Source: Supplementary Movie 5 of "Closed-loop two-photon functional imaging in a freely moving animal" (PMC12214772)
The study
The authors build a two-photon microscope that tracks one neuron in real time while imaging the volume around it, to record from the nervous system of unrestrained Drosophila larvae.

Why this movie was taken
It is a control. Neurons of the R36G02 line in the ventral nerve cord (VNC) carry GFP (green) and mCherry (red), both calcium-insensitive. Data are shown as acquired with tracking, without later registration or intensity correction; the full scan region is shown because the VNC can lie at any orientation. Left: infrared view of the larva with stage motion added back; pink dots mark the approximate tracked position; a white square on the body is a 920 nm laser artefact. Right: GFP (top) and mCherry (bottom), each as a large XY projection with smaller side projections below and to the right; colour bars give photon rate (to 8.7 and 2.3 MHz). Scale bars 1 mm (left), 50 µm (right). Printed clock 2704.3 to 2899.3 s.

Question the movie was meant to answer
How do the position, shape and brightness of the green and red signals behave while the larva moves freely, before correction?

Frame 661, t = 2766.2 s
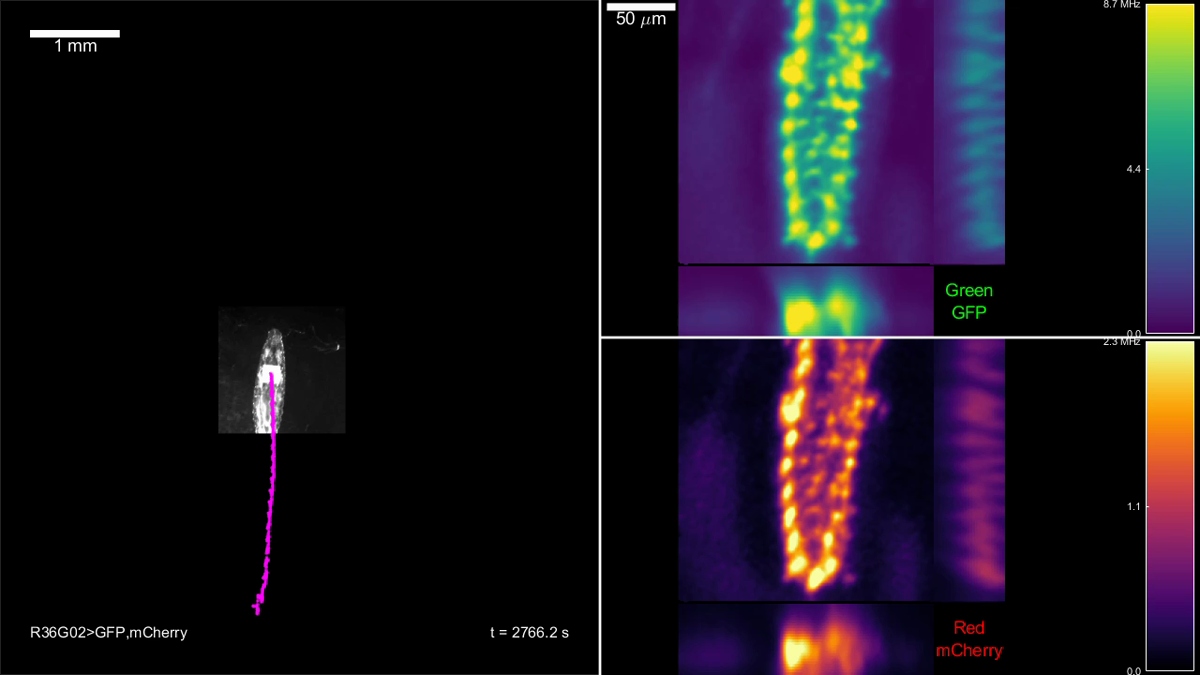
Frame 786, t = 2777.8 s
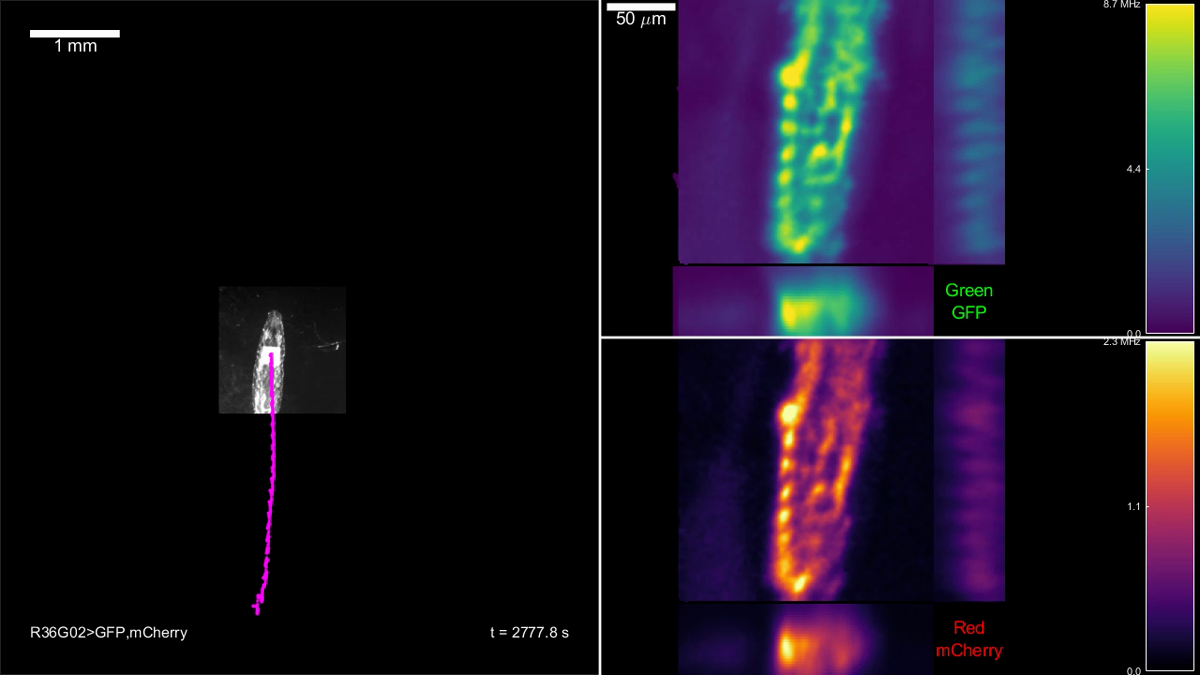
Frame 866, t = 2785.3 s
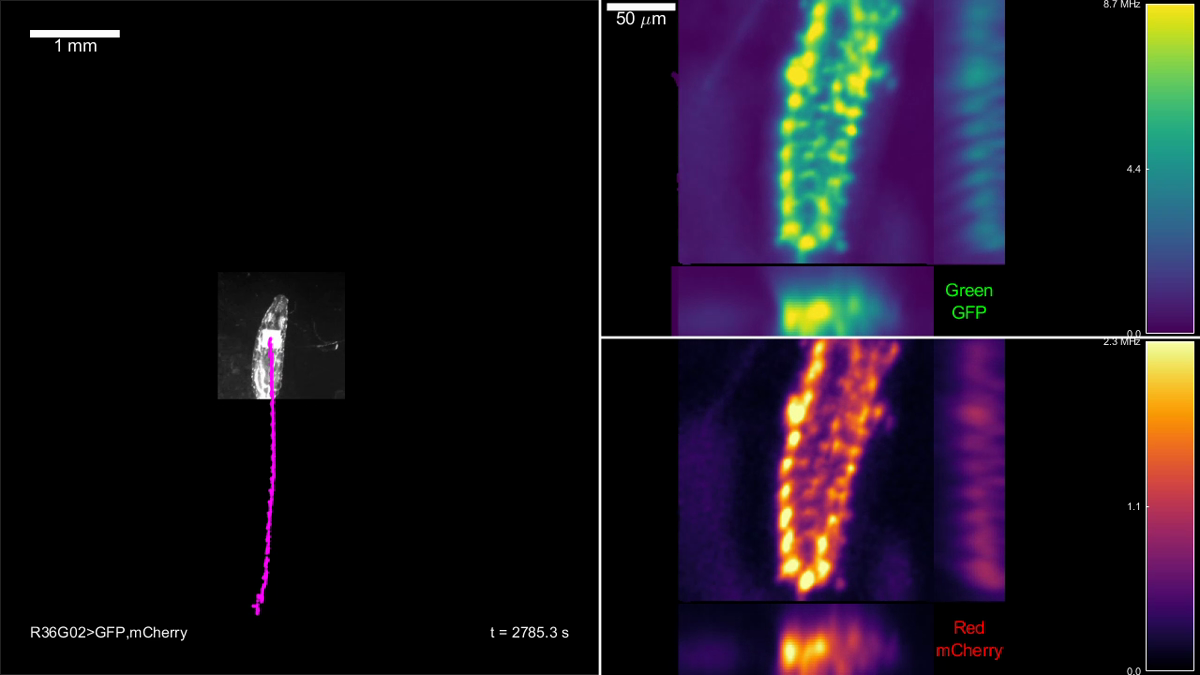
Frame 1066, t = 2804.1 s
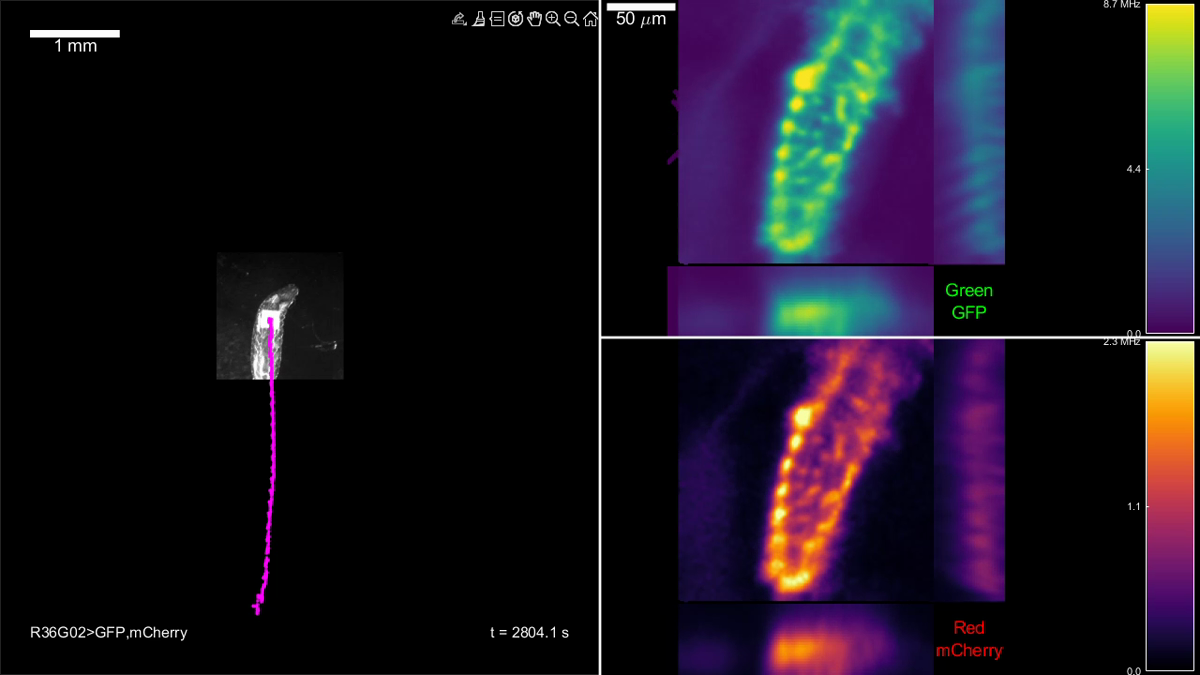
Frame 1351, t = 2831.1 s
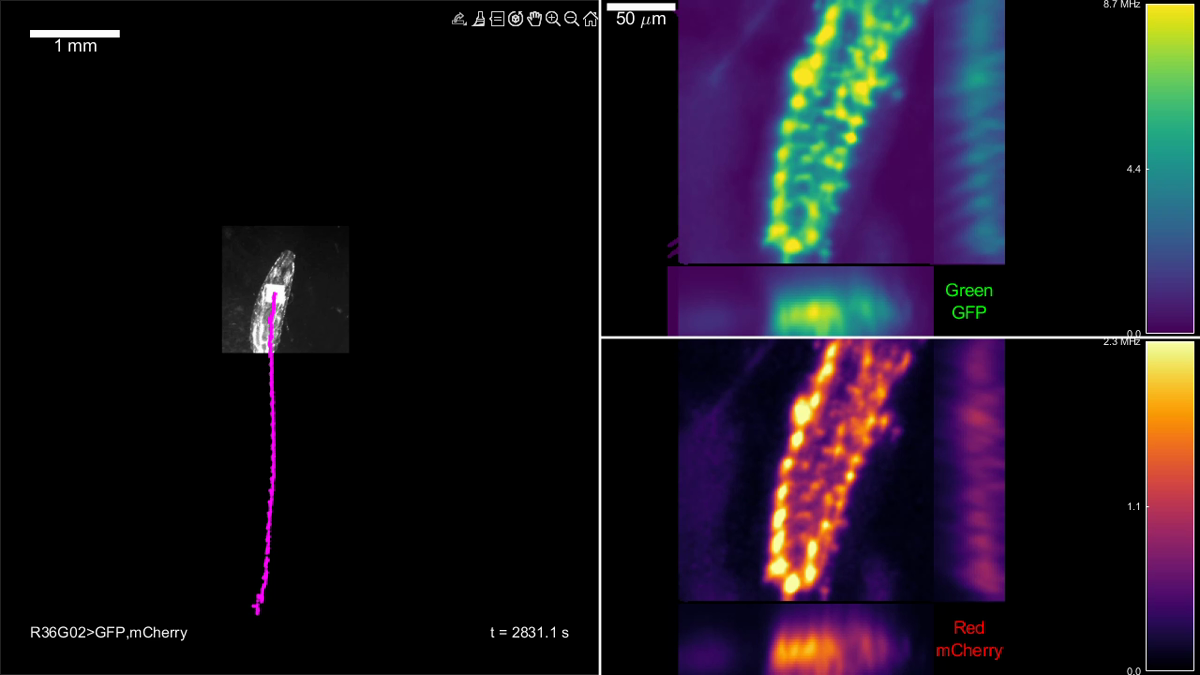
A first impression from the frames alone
One full cord displacement occurs without a forward step and is followed by a head sweep. Seen: nearly every displacement of the cord precedes a forward step. Near 2801.5 s the cord goes through its displaced state (frame 1043) and its beads return by about 2802.6-2803 s, but the tracked neuron does not advance and the head then sweeps aside (frame 1066). Inference: the internal, early part of a stride can run and be abandoned before the anterior body moves, so the cord's position may show when the larva switches from crawling to turning. In other work the larval gut and tail move before the body-wall wave reaches the front, so an aborted early phase is plausible. This is a single event.

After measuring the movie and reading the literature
Head swing comes just before a normal step
The nerve-cord movement thought to belong to an abandoned step was followed by a full-sized forward step at the expected time, with a sideways head swing just before it, in one larva.

What could not be tested comes first. No other larva could be scored (0 of 3 movies opened; one is the same recording), the tail is outside the infrared window, and only every fourth frame was available.

A fruit-fly larva crawls by sending a contraction wave from tail to head. In the slow stretch of this control recording the body wave advances, the cord is displaced and recovers, then the tracked neuron moves forward. The first reader saw a displacement near 2801.5 s, no advance and a head sweep, and proposed an abandoned stride.

The displacement is real and ordinary in size. So is the swing: the front shortens to 416 um and turns from about 5 to 39 degrees. The missing step is not. After a retreat at -21 um/s the window advances from 2803.7 s, reaching 49 um/s at 2804.5 s; neighbouring steps reach 48, 55, 39 and 41. Intervals are 6.0, 6.0, 7.5, 7.5 and 7.9 s, so no beat was skipped. In all, 7 of 7 displacements between 2780 and 2830 s were followed by a step, and only 3 of them carried a clear swing.

Did the step have its own wave? Patches behind the neuron moved forward in sequence at 2798.9, 2800.0 and 2801.1 s; the next sequence began about 2807.5 s. Each of the 4 strides in this window shows one such sequence. Wave to step took 3.4 s, against 2.6-3.4 s in neighbours. This meets the first reader's own refutation test.

Some measurements pull the other way. By a fixed reference, cord to step took about 2.7 s, against about 2; the automatic score gives 1.5 or 3.75 s. The retreat is deeper than in near neighbours, though steps without swings at 2872-2880 s show retreats as deep. Rear patches also move with the step, so a nearly simultaneous second wave is not fully excluded. The automatic score has 80 peaks for 51 steps and is not one-to-one. A short hold of the same stride therefore remains possible.

All 4 clear swings between 2745 and 2885 s came 0-0.8 s before a step peak. Why is untested here.

Fig. S3 and Movie 4 leave this moment out of forward crawling, under 'turns and pauses', without discussing it. PMC13480992 already reports bending released just before peak head speed; PMC5117870 found the rhythms apparently decoupled. What remains is a negative: in this larva, an ordinary stride carrying a small head swing.

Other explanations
(1) Aborted stride, turn, then a separate new stride (first reader). Predicts a second posterior wave before 2804.5 s; 0 separate sequences were seen in the visible body. Rear motion at 2803.7-2804.5 s, the unseen tail and the use of every fourth frame leave room. About 0.08.

(2) The same stride held for up to 1 s and completed. Fits the 2.7 s lag and the retreat; wave-to-step lag and step interval do not require it. About 0.35, within the 0.9.

(3) Tracker or display artefact. The bend is plain in the infrared and window motion is smooth. About 0.02.

(4) Displacement signals a switch to turning. 4 of 7 displacements in 2780-2830 s carried no clear swing, and 7 of 7 were followed by a step. Unsupported here; not tested in other larvae.

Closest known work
Nearest: PMC13480992 (opened, passages): bending is released in one stride phase, with angular velocity peaking just before peak head forward speed. Same: swing just before the anterior step. Differs: many larvae and a model there, one larva with cord imaging here. Left as new: only that the cord had already passed its displacement before the swing, seen here in one event.

PMC3156121 (opened): sweeps with a centreline bend over 40 degrees start after the previous peristalsis cycle ends. Here the head angle changes by about 34 degrees before the step; the angles are defined differently, so this neither confirms nor contradicts.

PMC5117870 (opened): reports peristalsis and lateral oscillation apparently decoupled, which goes against phase locking; my 4 of 4 is too few to decide.

PMC4446794 (opened): pause turns; rearing follows a pause at the end of a forward wave.

PMC10303936 (opened): CNS motion marks the peristaltic cycle and is out of sync with external movement.

PMC9199175 (opened): crawling mechanics; passages read do not treat aborted strides.

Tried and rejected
Magenta-trail tip as position: hides backward motion, so replaced by sub-pixel window edges. Panel sharpness and green brightness: too dependent on pose. Moving-median cord score: often two peaks per stride and distorted by the pose change at 2804 s; the event was read from a fixed pre-sweep frame. Automatic body-patch maxima sometimes picked the step and not the wave, so wave times were partly read by eye; left and right strips disagree, and the trail and laser square can bias them. The patch 50 px behind the neuron gave no data. Movies 2 and 7: score too noisy. Position and head geometry after about 2911 s were not used: the trail tip reaches my crop limit and the file's last frame jumps back in time.

